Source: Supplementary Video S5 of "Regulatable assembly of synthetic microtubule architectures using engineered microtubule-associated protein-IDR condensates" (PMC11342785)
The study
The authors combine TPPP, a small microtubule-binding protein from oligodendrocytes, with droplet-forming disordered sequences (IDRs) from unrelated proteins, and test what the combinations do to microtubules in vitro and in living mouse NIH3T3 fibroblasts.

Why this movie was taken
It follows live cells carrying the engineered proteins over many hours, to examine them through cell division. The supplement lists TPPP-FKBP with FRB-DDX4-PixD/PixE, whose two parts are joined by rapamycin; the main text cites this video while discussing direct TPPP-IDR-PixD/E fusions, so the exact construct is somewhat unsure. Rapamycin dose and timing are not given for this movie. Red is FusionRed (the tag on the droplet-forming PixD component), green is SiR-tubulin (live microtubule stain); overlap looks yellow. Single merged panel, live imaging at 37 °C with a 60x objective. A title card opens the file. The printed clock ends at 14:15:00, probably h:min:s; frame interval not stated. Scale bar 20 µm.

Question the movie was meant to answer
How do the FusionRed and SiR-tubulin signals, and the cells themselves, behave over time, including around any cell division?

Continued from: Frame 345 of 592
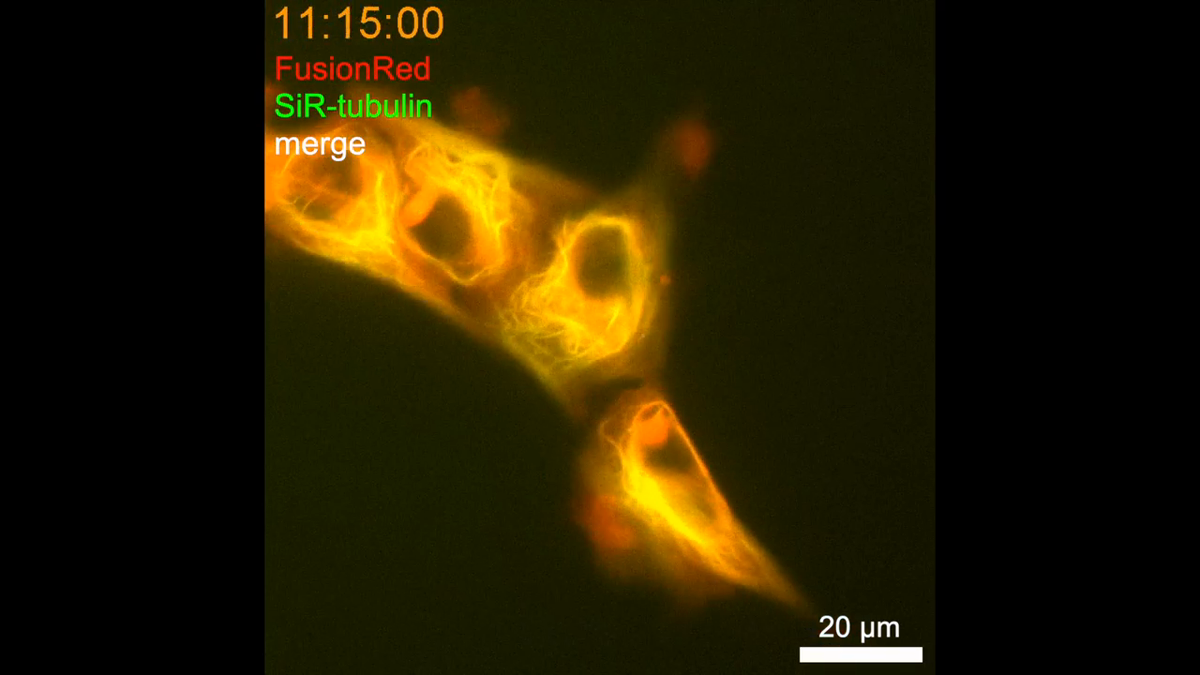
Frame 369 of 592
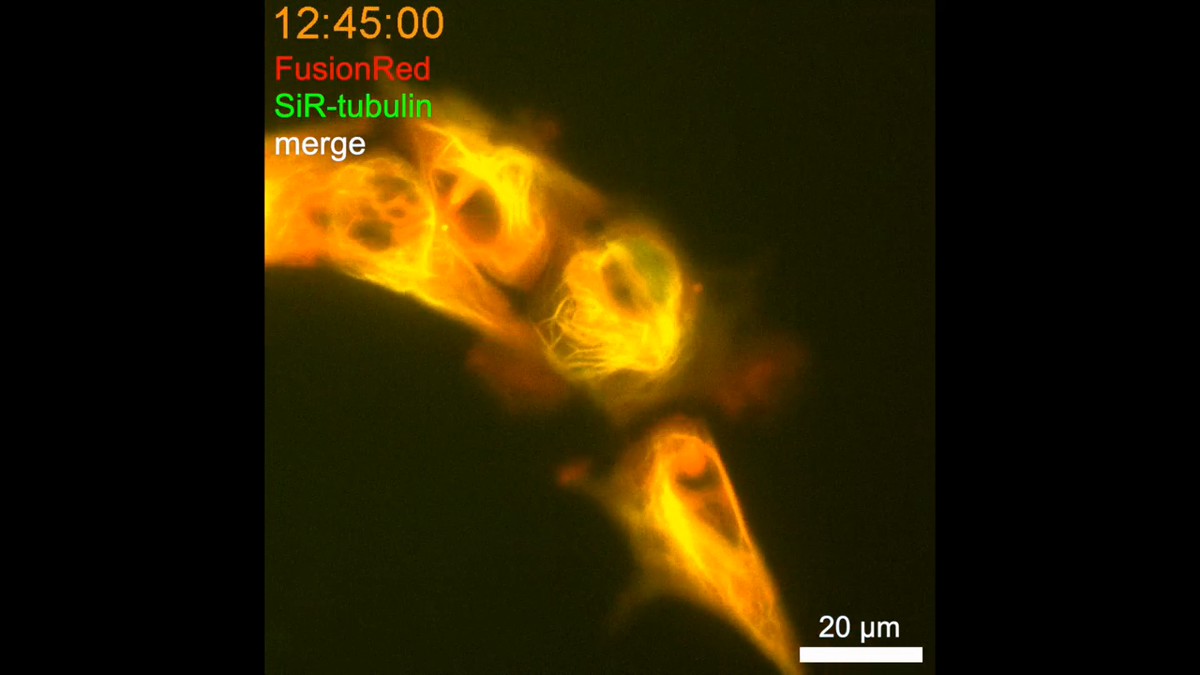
The daughters keep rearranging without losing their coated arrays, and they touch again before parting: FusionRed-containing edges bridge the 11:15 gap by 11:30, contact continues to about 12:15, and a gap is back by 12:45. The loosening I described earlier was therefore temporary, probably exploratory lamellae making weak contacts.

The upper daughter gathers its bundles into a compact, looped basket while FusionRed-rich, tubulin-poor protrusions spread nearby. Bundles now seem to cross its nuclear region, leaving one side with diffuse SiR-tubulin but little FusionRed; overlying material or nuclear reshaping could explain this. The inherited arm is still a clear strand about 4 µm long beneath the nucleus at 11:30. At 11:45 two short strands lie there, perhaps the arm splitting or a neighbouring bundle, and one about 3 µm long remains to 12:45. If that is the arm, it has survived 3.75 hours after severing while slowly shortening, though bright bundles around it make the identity less certain.

The lower daughter keeps its lengthwise bundle, and its FusionRed-rich patch becomes a rounder body about 4 µm wide, capping a crescent-shaped dark nuclear region. This suggests a condensate indenting the nucleus, though overlap would look similar. In the adjacent neighbour, the thick body persists as a bar across the nucleus; the outer neighbour's nuclear region becomes several dark pockets, through overlying bundles or lobulation.

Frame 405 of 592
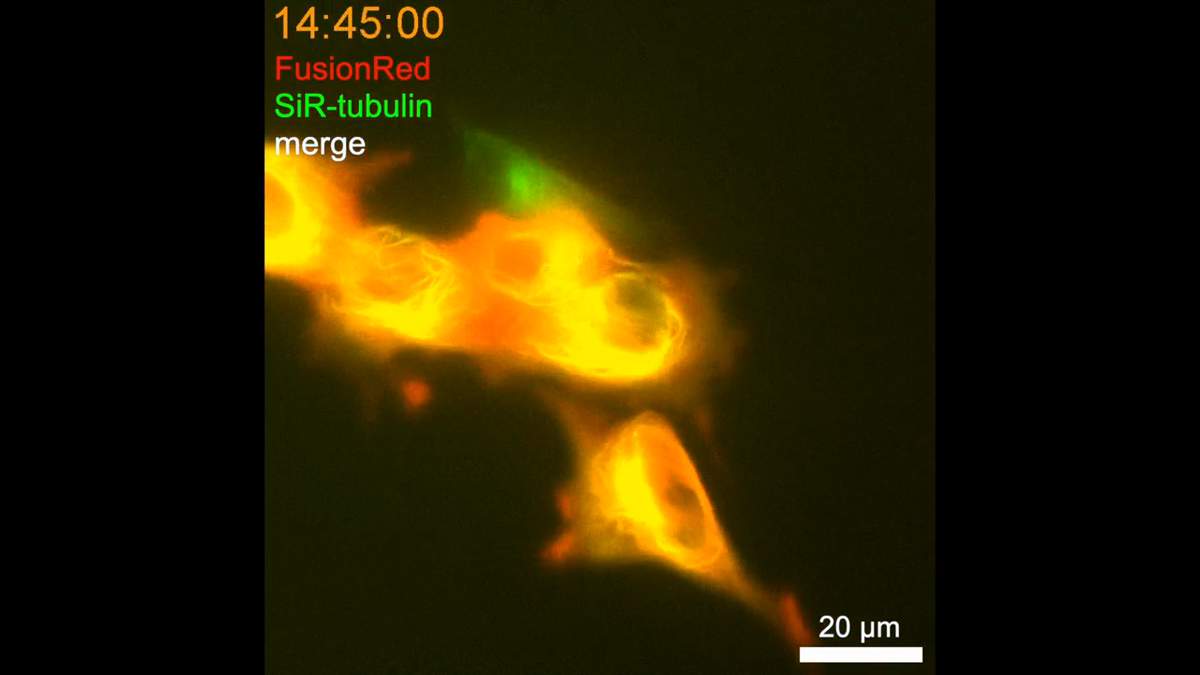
The daughters remain in interphase, spreading and contracting, with coated bundles still caging their nuclei nearly nine hours after furrowing. The upper daughter's loose basket closes into a tighter ring around one rounder, FusionRed-poor nuclear region; crosslinking and motor-driven packing could do this. The lower daughter shortens its process by 13:45, then re-extends it, reaching a FusionRed-rich, tubulin-poor tip. Its rounded body loses its outline as bundles thicken beside the nucleus, so it may have dispersed, merged or left focus.

The outer neighbour's nuclear pockets give way to one round region at 13:15, then return, favouring overlying material over my suggested lobulation.

Between 14:30 and 14:45, the adjacent neighbour abruptly pulls its upper edge inward and presses against the upper daughter, probably through detachment and contraction. Its bar is no longer resolved. Meanwhile, a SiR-tubulin-labelled cell without obvious FusionRed arrives, probably a non-expressing cell, though it is too blurred to judge whether it lacks bundles.

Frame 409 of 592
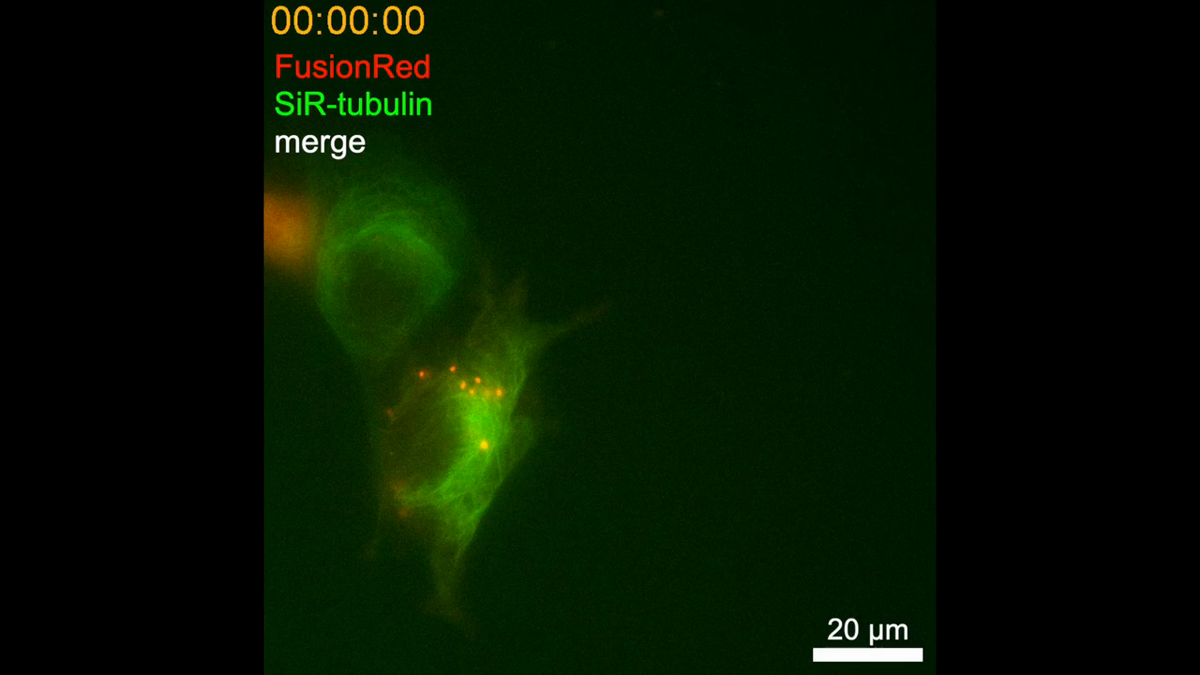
The movie now starts a second recording, with the clock back at zero and different cells, so this is a fresh starting state and not the daughters losing their bundles.

The new central fibroblast is in interphase: its microtubules are densest in a crescent beside a dark nuclear region, then fan out as fine, mostly uncoated filaments into its processes. Its PixD component gathers in about ten foci roughly 1 µm wide, several clustered at one nuclear edge. The brightest lies within the densest microtubules and overlaps SiR-tubulin, perhaps a condensate on the array or near the centrosome, though stacking in depth could look the same.

The first fibroblast also began with foci and little coat, so this seems a repeatable early state. It would fit weak or not yet completed coupling between TPPP and PixD, as before rapamycin acts, but low expression remains possible.

A touching cell shows curved microtubules with no FusionRed foci or coat; it may express the construct weakly or not at all, so it is not yet a safe control. A third, strongly expressing cell sits beyond it.

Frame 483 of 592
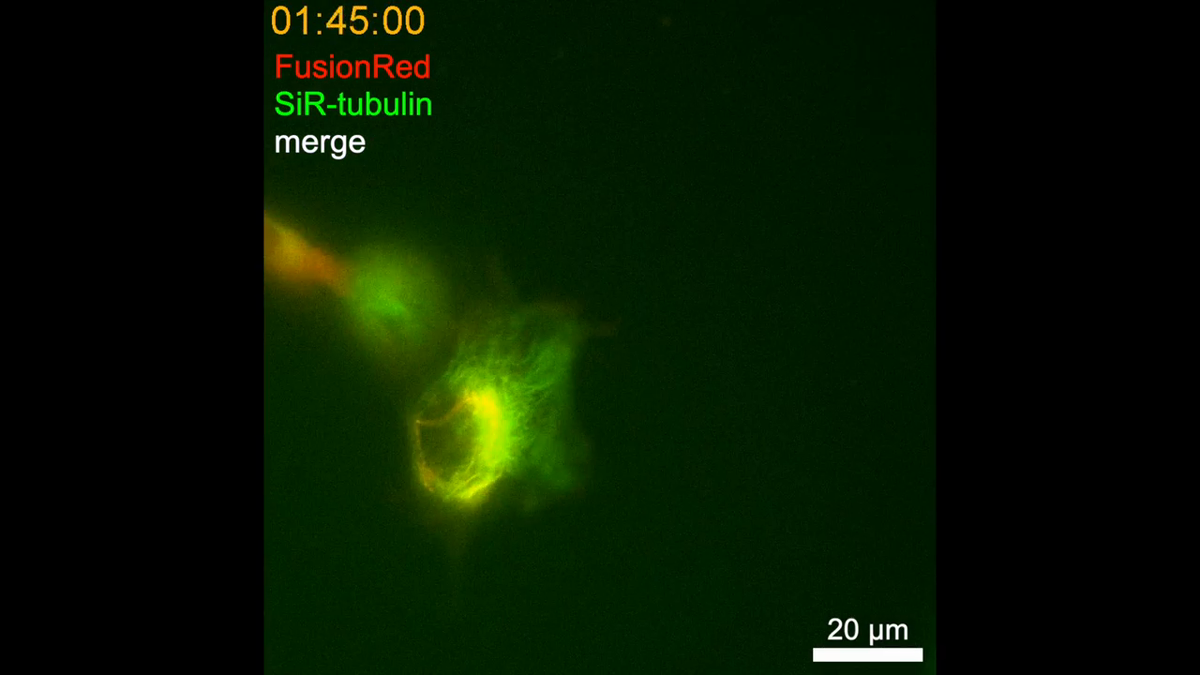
The second fibroblast moves its PixD component from foci onto microtubules, repeating the first cell's sequence. At 0:15 the foci at one nuclear edge are shrinking or joining into short strands, by 0:30 most have become strands, and by 1:00 a coated cage is taking shape around the nuclear region, with a thin bundle across one corner; the focus in the densest microtubules fades into the coat last. Such rapid onset fits TPPP-PixD coupling, perhaps by rapamycin, drawing on both foci and diffuse protein; new expression and SiR-tubulin uptake may add signal.

The coat is densest beside the nucleus, whereas wavy filaments fanning outward carry less FusionRed. Perinuclear microtubules are probably more stable and closely packed, favouring multivalent crosslinking; TPPP alone is also enriched near the centrosome and sparse at the periphery in NRK cells (PMC7072251). Meanwhile the cell retracts its processes and spreads a broad edge away from the nucleus.

The touching neighbour rings its nucleus with increasingly sharp microtubules. By 1:15–1:30 a few strands over its nuclear region carry a little FusionRed and a small tubulin focus, perhaps a centrosome, lies there, so it probably expresses weakly. At 1:45 it has abruptly rounded into a blurred body with a tubulin-bright centre. Mitotic entry is likely, though no spindle is resolved. The strongly expressing cell extends a tapering process up to it.

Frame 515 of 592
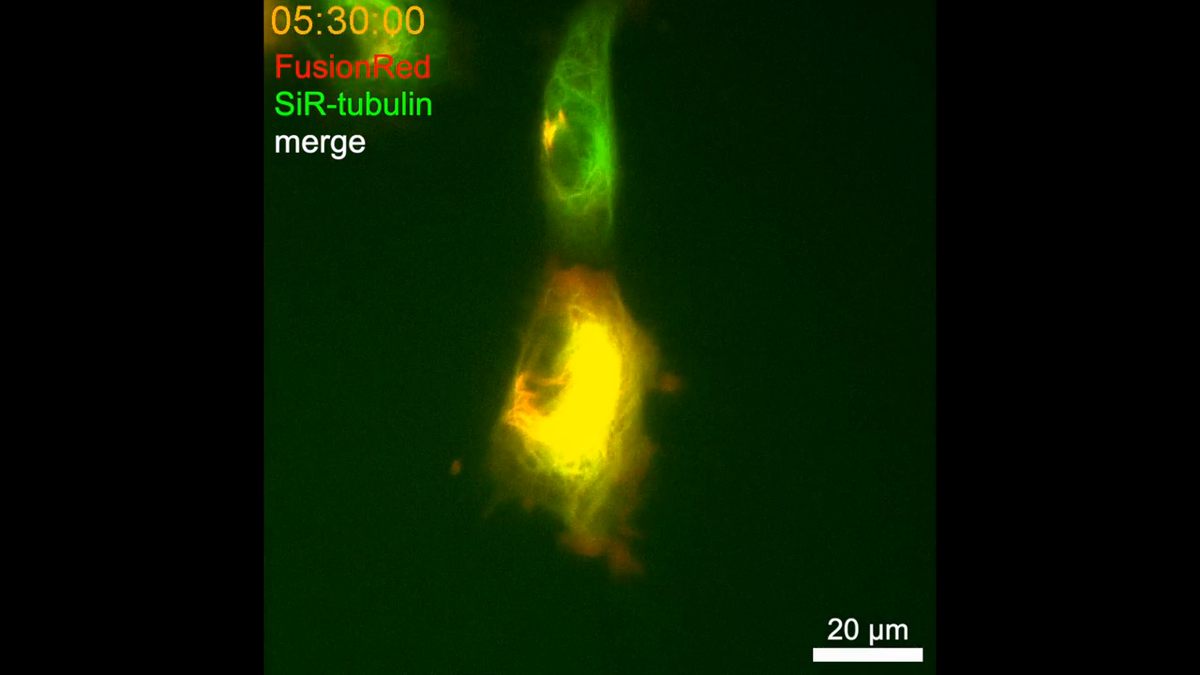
The rounded neighbour divides. It is a sphere at 2:15, shows a long tubulin-rich body between two dim lobes at 2:30, probably the anaphase spindle, and by 2:45 is two lobes joined by a short bar. At 3:00 the bridge is about 12 µm long, its arms carrying PixD component and SiR-tubulin while its midpoint keeps SiR-tubulin with almost no FusionRed, as in the first division but more cleanly. Bundling in the bridge probably concentrates the little protein this cell has; its microtubules are stable, closely packed and readily crosslinked. The nearer daughter meanwhile regrows a mostly uncoated array from a bright centre, probably its centrosome.

That daughter moves away, stretching the bridge to roughly 19 µm by 4:45, and from about 4:00 a lightly coated strand also curves along its nuclear edge. Between 4:45 and 5:00 the bridge microtubules part: the coated arm has recoiled into forked pieces at that nuclear edge, while a thin, FusionRed-free tubulin thread still trails outward for about 12 µm, shortens by 5:15 and is gone by 5:30. The pieces gather with the perinuclear strand into a strongly coated bundle about 7 µm long. This is a second inherited bridge arm, severed roughly 2.5 hours after furrowing.

The central fibroblast stays in interphase while its coat thickens into a dense mass beside the nucleus, through continued recruitment, expression or dye uptake. Saturated signal hides individual bundles, but FusionRed-rich, tubulin-poor protrusions keep exploring.

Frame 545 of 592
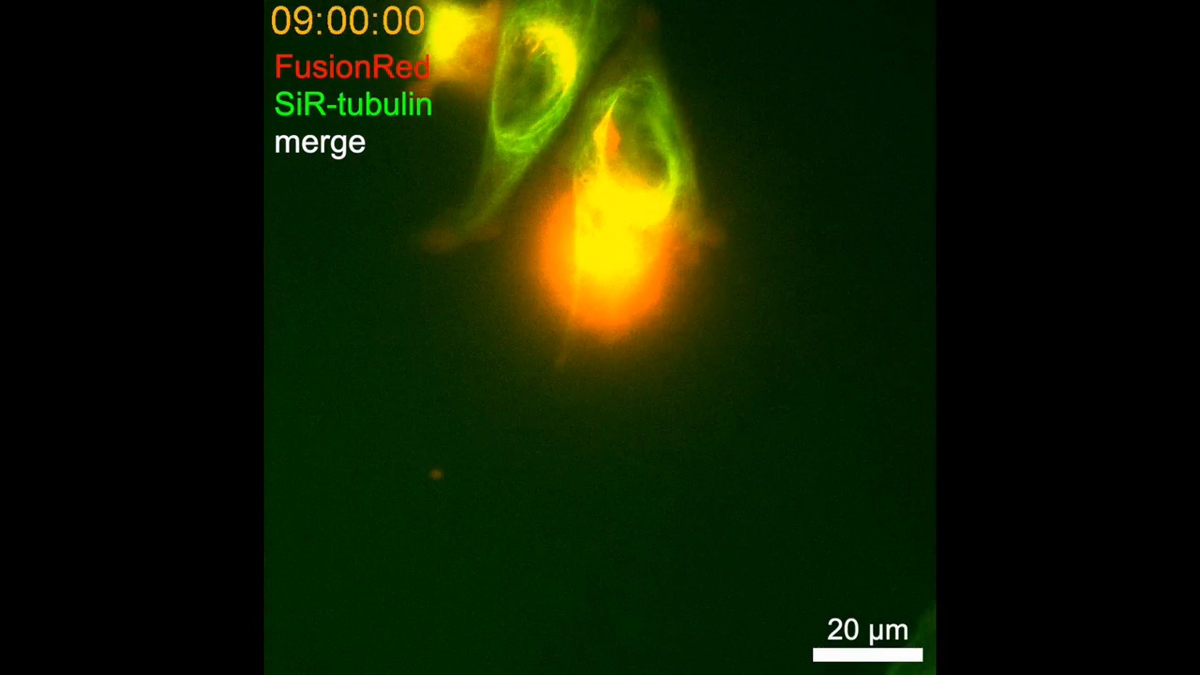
The central fibroblast loads its array with still more PixD component, then rounds up abruptly, probably entering mitosis. Through 8:15 it stays spread, with coated bundles around the nucleus and a long straight one along one edge, while FusionRed increasingly fills its cytoplasm and veils the nuclear region; added expression and cell thickening could both contribute. It draws in to an oval by 8:45, and at 9:00 is a bright, blurred body about 25 µm across including glow, trailing a thin strand that may be a retraction fibre. The speed resembles the earlier mitotic roundings, but with no spindle or furrow visible, detachment or death remains possible. Whether its cage was dismantled is hidden by saturated signal.

The nearby daughter respreads and gathers its microtubules into a ring around the nucleus. Already by 6:00–6:15 FusionRed coats the innermost strands on the far side of the nucleus from the inherited arm, and by 7:00–8:00 it forms a distinct inner arc while outer filaments stay nearly bare, so coat is forming anew. A cell at the other end of the former bridge, probably its sister, shows the same pattern. The inherited arm persists at the nuclear edge, becoming more compact; at 9:00, four hours after severing, a tapered, FusionRed-rich body there is probably the same bundle.

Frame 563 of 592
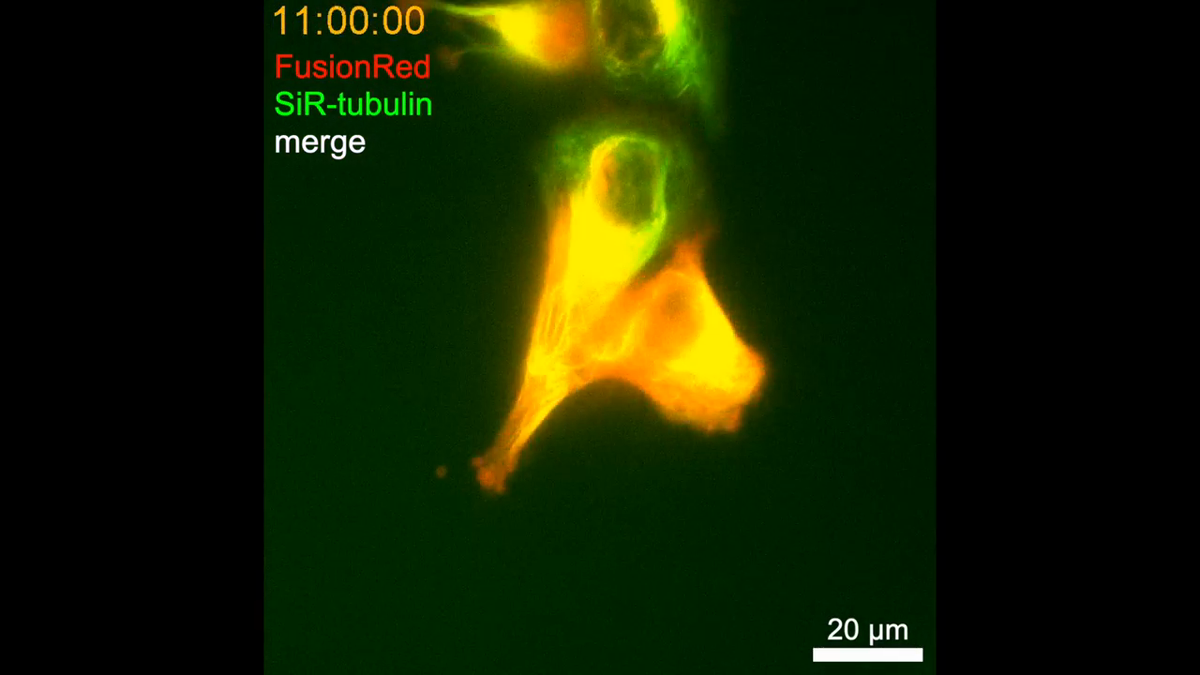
The central fibroblast survives its rounding and respreads, so death at 9:00 is now excluded and mitosis is the best explanation. It stays bright and thick until at least 10:00, then by 10:30 flattens into two broad lobes, probably daughters. No furrow or midbody is resolved beneath the overlapping nearby daughter. Only the lobe farther from that cell shows a clear dark nuclear region, and a wide FusionRed-rich strap still joins the lobes at 11:00. A failed division, or daughters simply overlapping, would also fit.

Coated filaments are already abundant at 10:30, then align lengthwise as one lobe draws in its thin upper process and stretches a long one tipped with FusionRed-rich protrusions. Saturation during rounding leaves open whether these bundles persisted or were rapidly rebuilt.

The nearby daughter keeps its FusionRed-rich body at the nuclear edge, now about 6 hours after the bridge microtubules parted, but it is blunter. If it is the inherited arm, as seems likely, it is long-lived yet slowly reshaping.

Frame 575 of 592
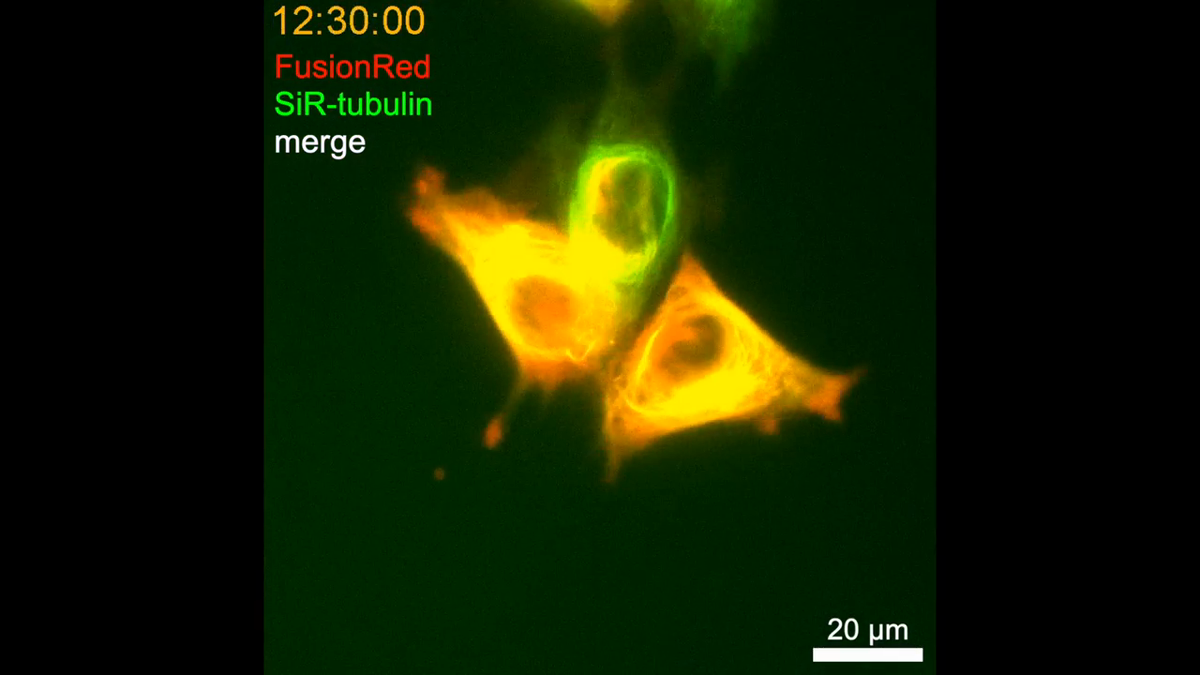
The central fibroblast's division succeeded: its two lobes are now separate daughters, each with its own nuclear region and coated microtubule array, so the failed division I left open is unlikely. The FusionRed-rich strap gives way between 11:15 and 11:30 to a narrowing contact with a dark cleft. On either side lie a short coated strand in one daughter and a straight rod, about 8–10 µm long, along the other's nuclear edge. These are probably severed bridge arms, and a tiny bright dot between the cells at 12:00 could be a midbody remnant; no intact midbody was resolved, so freshly built bundles remain possible.

Their dense arrays do not prevent repolarisation. One daughter withdraws its long process, leaving a thin strand, and extends a FusionRed-tipped protrusion in a new direction, while the other bends its bundles into a cage around its nucleus.

The nearby daughter abruptly contracts at 12:15, probably by detaching, yet keeps FusionRed-coated strands at its nucleus. Its inherited arm is no longer clearly separable from them.

